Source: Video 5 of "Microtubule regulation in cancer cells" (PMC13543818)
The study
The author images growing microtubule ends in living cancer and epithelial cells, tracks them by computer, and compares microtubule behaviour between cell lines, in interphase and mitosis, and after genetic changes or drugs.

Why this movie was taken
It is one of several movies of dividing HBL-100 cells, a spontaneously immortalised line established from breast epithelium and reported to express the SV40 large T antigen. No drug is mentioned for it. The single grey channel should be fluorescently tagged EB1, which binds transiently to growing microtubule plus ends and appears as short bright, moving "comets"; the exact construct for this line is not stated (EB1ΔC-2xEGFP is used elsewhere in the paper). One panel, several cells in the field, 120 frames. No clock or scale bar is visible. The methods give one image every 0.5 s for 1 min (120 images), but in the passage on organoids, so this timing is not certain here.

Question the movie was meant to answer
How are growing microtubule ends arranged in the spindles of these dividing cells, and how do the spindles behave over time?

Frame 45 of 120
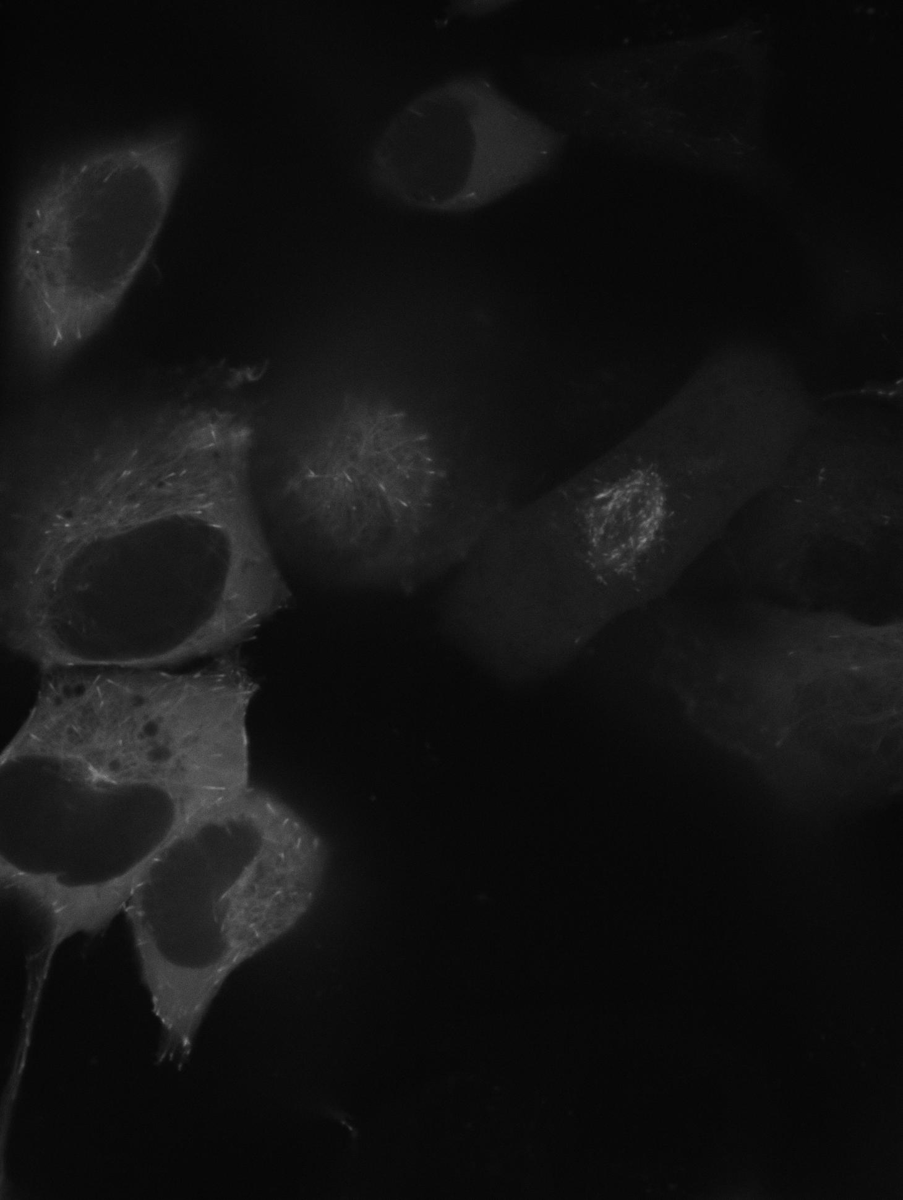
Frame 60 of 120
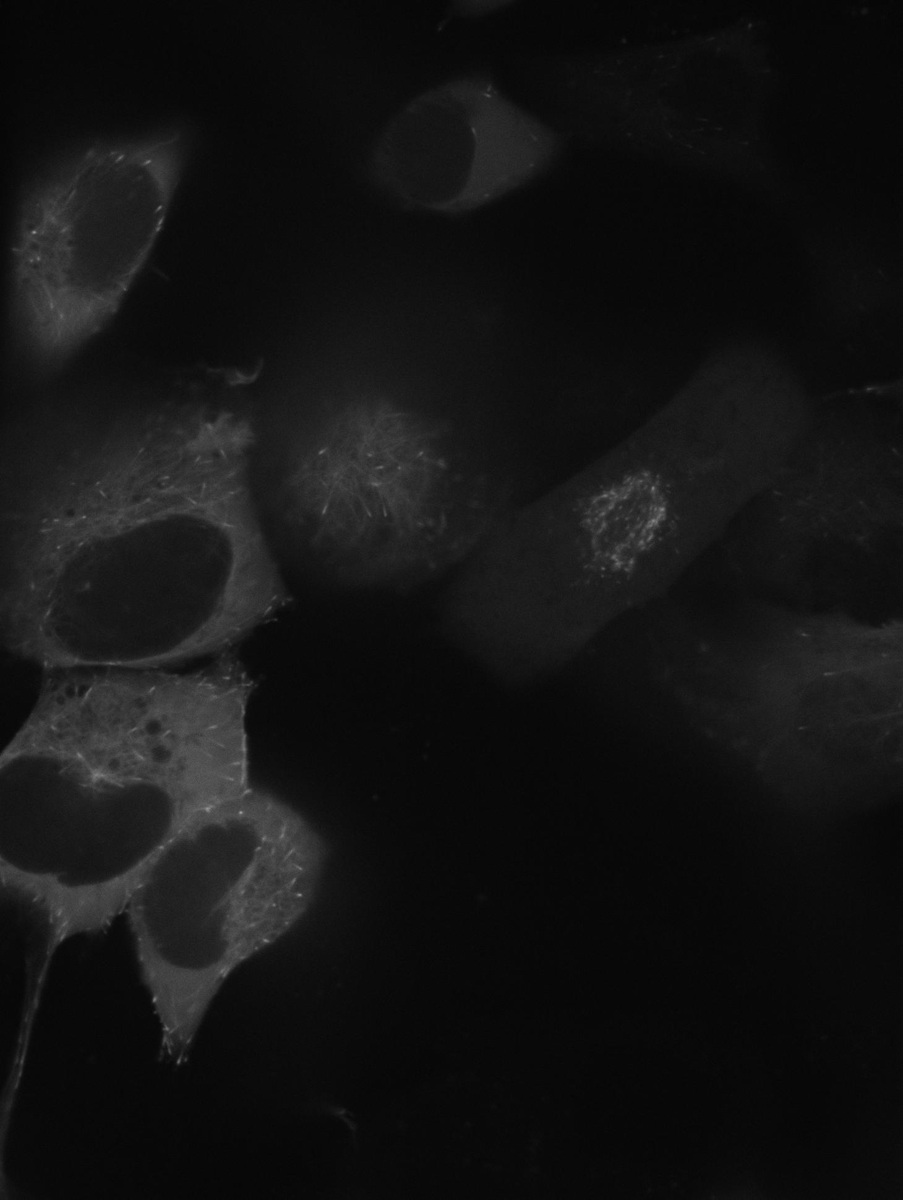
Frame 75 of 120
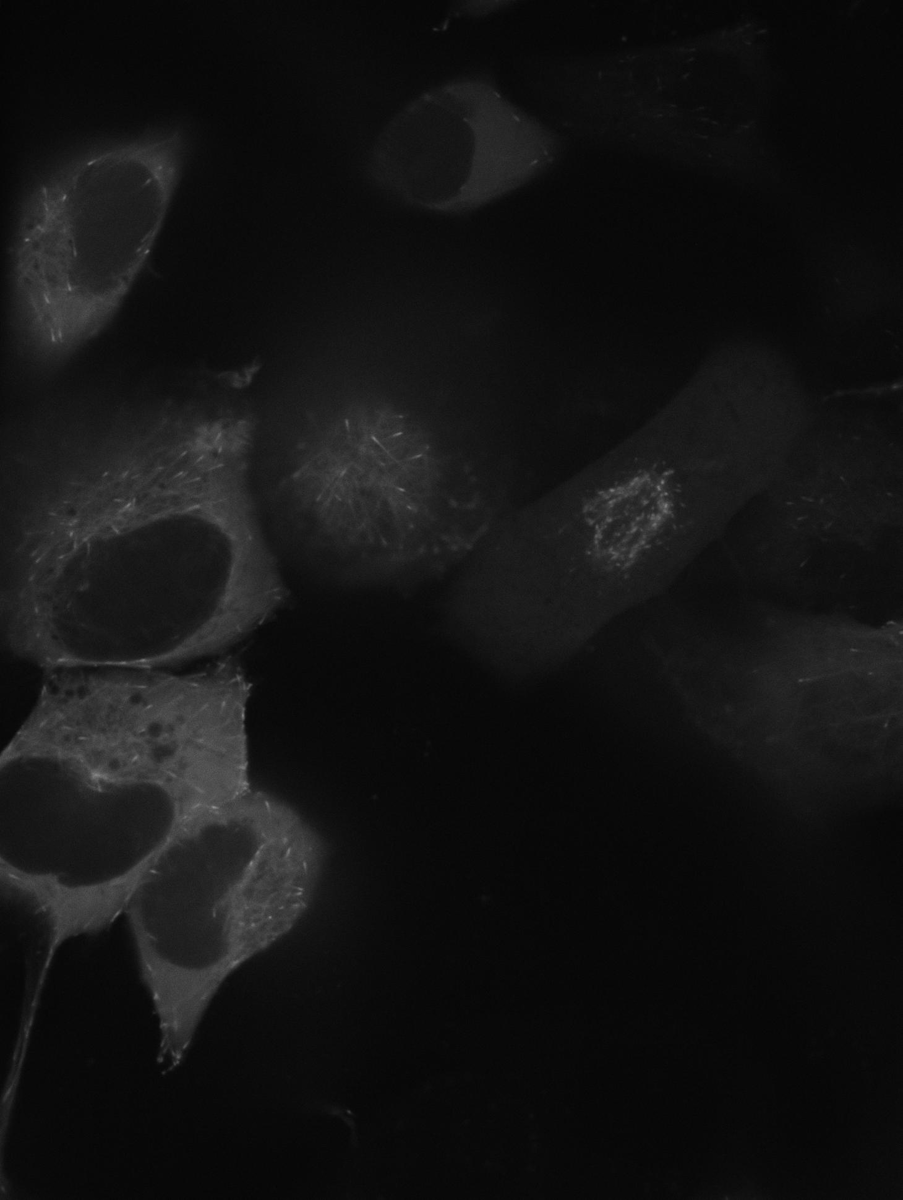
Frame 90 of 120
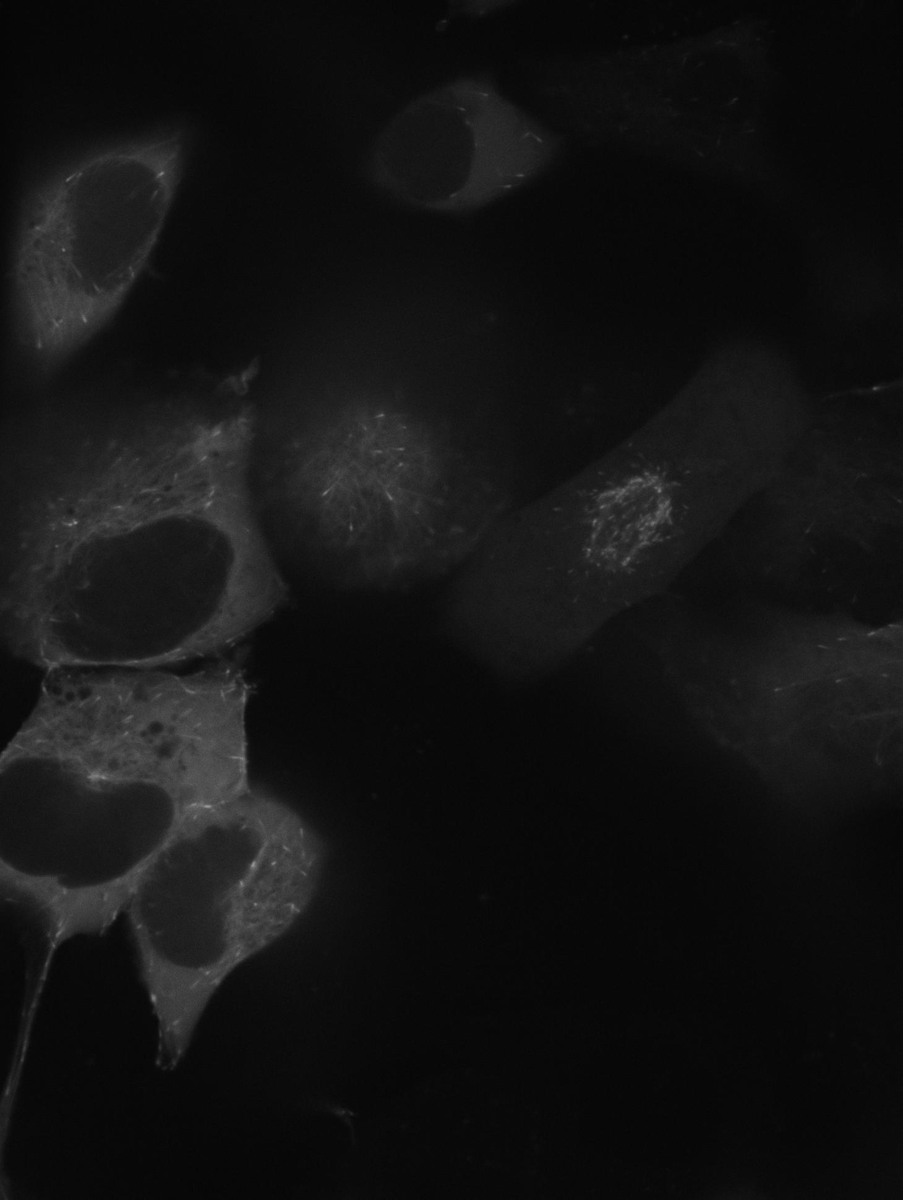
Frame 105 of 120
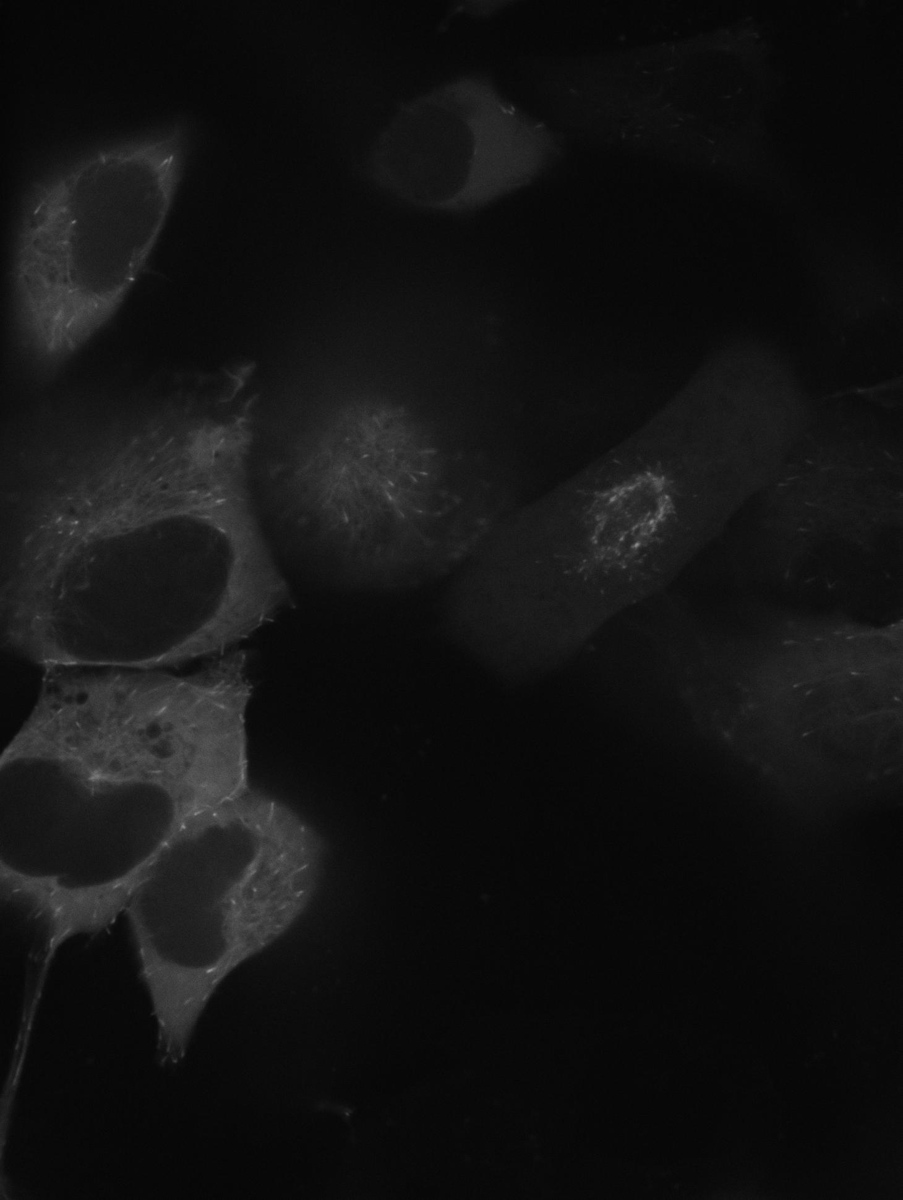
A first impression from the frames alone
Spindle turns toward the cell's long axis before anaphase although its visible asters are short. Seen: the spindle axis swings by roughly 10° toward the long axis of its cell between about frames 45 and 100, then stops, while a neighbouring interphase nucleus does not turn. Earlier tracking put 95% of comets within about 0.6 spindle lengths of the nearer pole, and none was seen reaching the cell's far ends. Known: in other cells cortical dynein pulls on astral microtubules that touch the cortex. Inference: the torque could come from contacts with the nearby sides, from long astral microtubules out of focus or not growing (EB1 would miss them), or from length-dependent pulling within the cytoplasm. This tests whether far-end cortical contact is needed for long-axis alignment.

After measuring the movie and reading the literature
Spindle rocks rather than lining up
In one dividing cell the spindle swings toward the cell's long axis, but it had swung away before and drifts back after, and its growing microtubules already reach the nearby cell sides, so the movie shows small back-and-forth rocking and cannot test whether short asters align a spindle.

Two tests the claim needs cannot be run: 3D tracking of the poles, and perturbation of cortical pulling. The one that could be run, whether the turn is one-way, came out against it.

The spindle of the elongated HBL-100 cell does turn in the stated window. Six of six outline fits give -13.5° (12-16°), from 62° to 48°, toward a cell axis of about 40°. Registration gives about -9.5°, and three interphase nuclei stay within 1-2.5°. But the fibres inside the spindle, measured independently of its outline, turn only about -5° in that window, so part of the apparent turn is a change of outline or tilt; the spindle becomes more elongated meanwhile.

The window also begins at a turning point. The outline axis had just moved about 9° the other way, reversed briefly near frames 55-61, and drifted back 3° after frame 100; the net change is -2.5°, with a method range including zero. Fibre angle goes 44, 55, 45, 49, 40, 50°, ending 5° farther from the long axis. Two measurements weaken the word rocking: registration shows the first outward swing as only 4-5°, and it hardly appears at one pole end. That pole-end test itself fails on a positive case, Vid. 3, so it decides little.

One spindle in each of four other movies turns back and forth under the same measurement, 4 of 4, although Vid. 4 is nearly round and weak. Vid. 1 is unmistakable by eye. None of the four turns one-way to its long axis; of the two measurably elongated cells, one ends nearer and one does not. Only two of these movies are HBL-100.

The aster premise is half right. No growing ends were seen at the cell's far ends, but persistent comets reach both nearby sides, so contact with the cortex is available, and EB1 misses non-growing and out-of-focus microtubules. Pulling, pushing and cytoplasmic drag are all untested here.

The paper reports rocking in HBL-100 cells, using Vid. 3, and cites Vid. 5 only for unfocused poles. Its figures and supplements could not be opened. Shape-guided alignment through LGN is known in HeLa cells (PMC7521479). What remains is one more spindle with small back-and-forth motion, of a kind the paper already describes.

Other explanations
(a) Tilt or reshaping of the outline as the main cause: about 14%. FOR: aspect ratio 1.21 to 1.45; fibres turn only 5° in the window against 13.5° for the outline; pole ends differ. AGAINST: fibres do turn 14° between frames 21-30 and 95-100, and registration and both pole ends move the same way in the window. 3D test cannot be run: single plane.
(b) Shape-guided turning using contacts with the nearby sides, on top of rocking: about 12%. FOR: comets reach both sides; LGN-dependent alignment is established in HeLa (PMC7521479). AGAINST: no net approach. Perturbation test cannot be run.
(c) Length-dependent pulling within the cytoplasm, no cortical contact: about 2%. Nothing here separates it; side contacts make it unnecessary.
(d) Stage drift or whole-cell rotation: not enough for 10°, by the nuclei and region shifts.

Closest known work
Nearest opened: PMC13543818 (source): rocking in the same line; it shows Vid. 3 and does not relate motion to the cell's long axis. Left as new: only that the Vid. 5 spindle, cited for unfocused poles, also moves back and forth.
PMC7521479 (passages opened): HeLa, bipolar spindles turn to the interphase long axis through chromatin-patterned LGN and astral microtubules, monopolar spindles oscillate in cells on lines. Same: shape-guided turning, back-and-forth motion. Differs: HeLa, perturbations, many cells (n=94 control).
PMC5071606 (passages opened): C. elegans embryo, spindle orientation tracked; rocking starts at anaphase. Differs in organism and stage.
PMC4191959 (passages opened): HeLa, model of spindle rotation and translation from pole-to-cortex connections.
PMC4444851 (abstract opening only): cell size and spindle positioning.

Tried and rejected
PCA of comet positions: too noisy. Intensity threshold for the elongated cell failed, so its axis comes from edge sharpness. Pole-end registration with a fixed centre is not reliable for a spindle that also shifts: it fails in Vid 3 (r=-0.3 between ends, where the turn is plain), so it is weak evidence either way in Vid 5. Checks returned no output and were rerun as 24 and 36. The 95% within 0.6 spindle lengths was not recomputed because the poles are not discrete points.

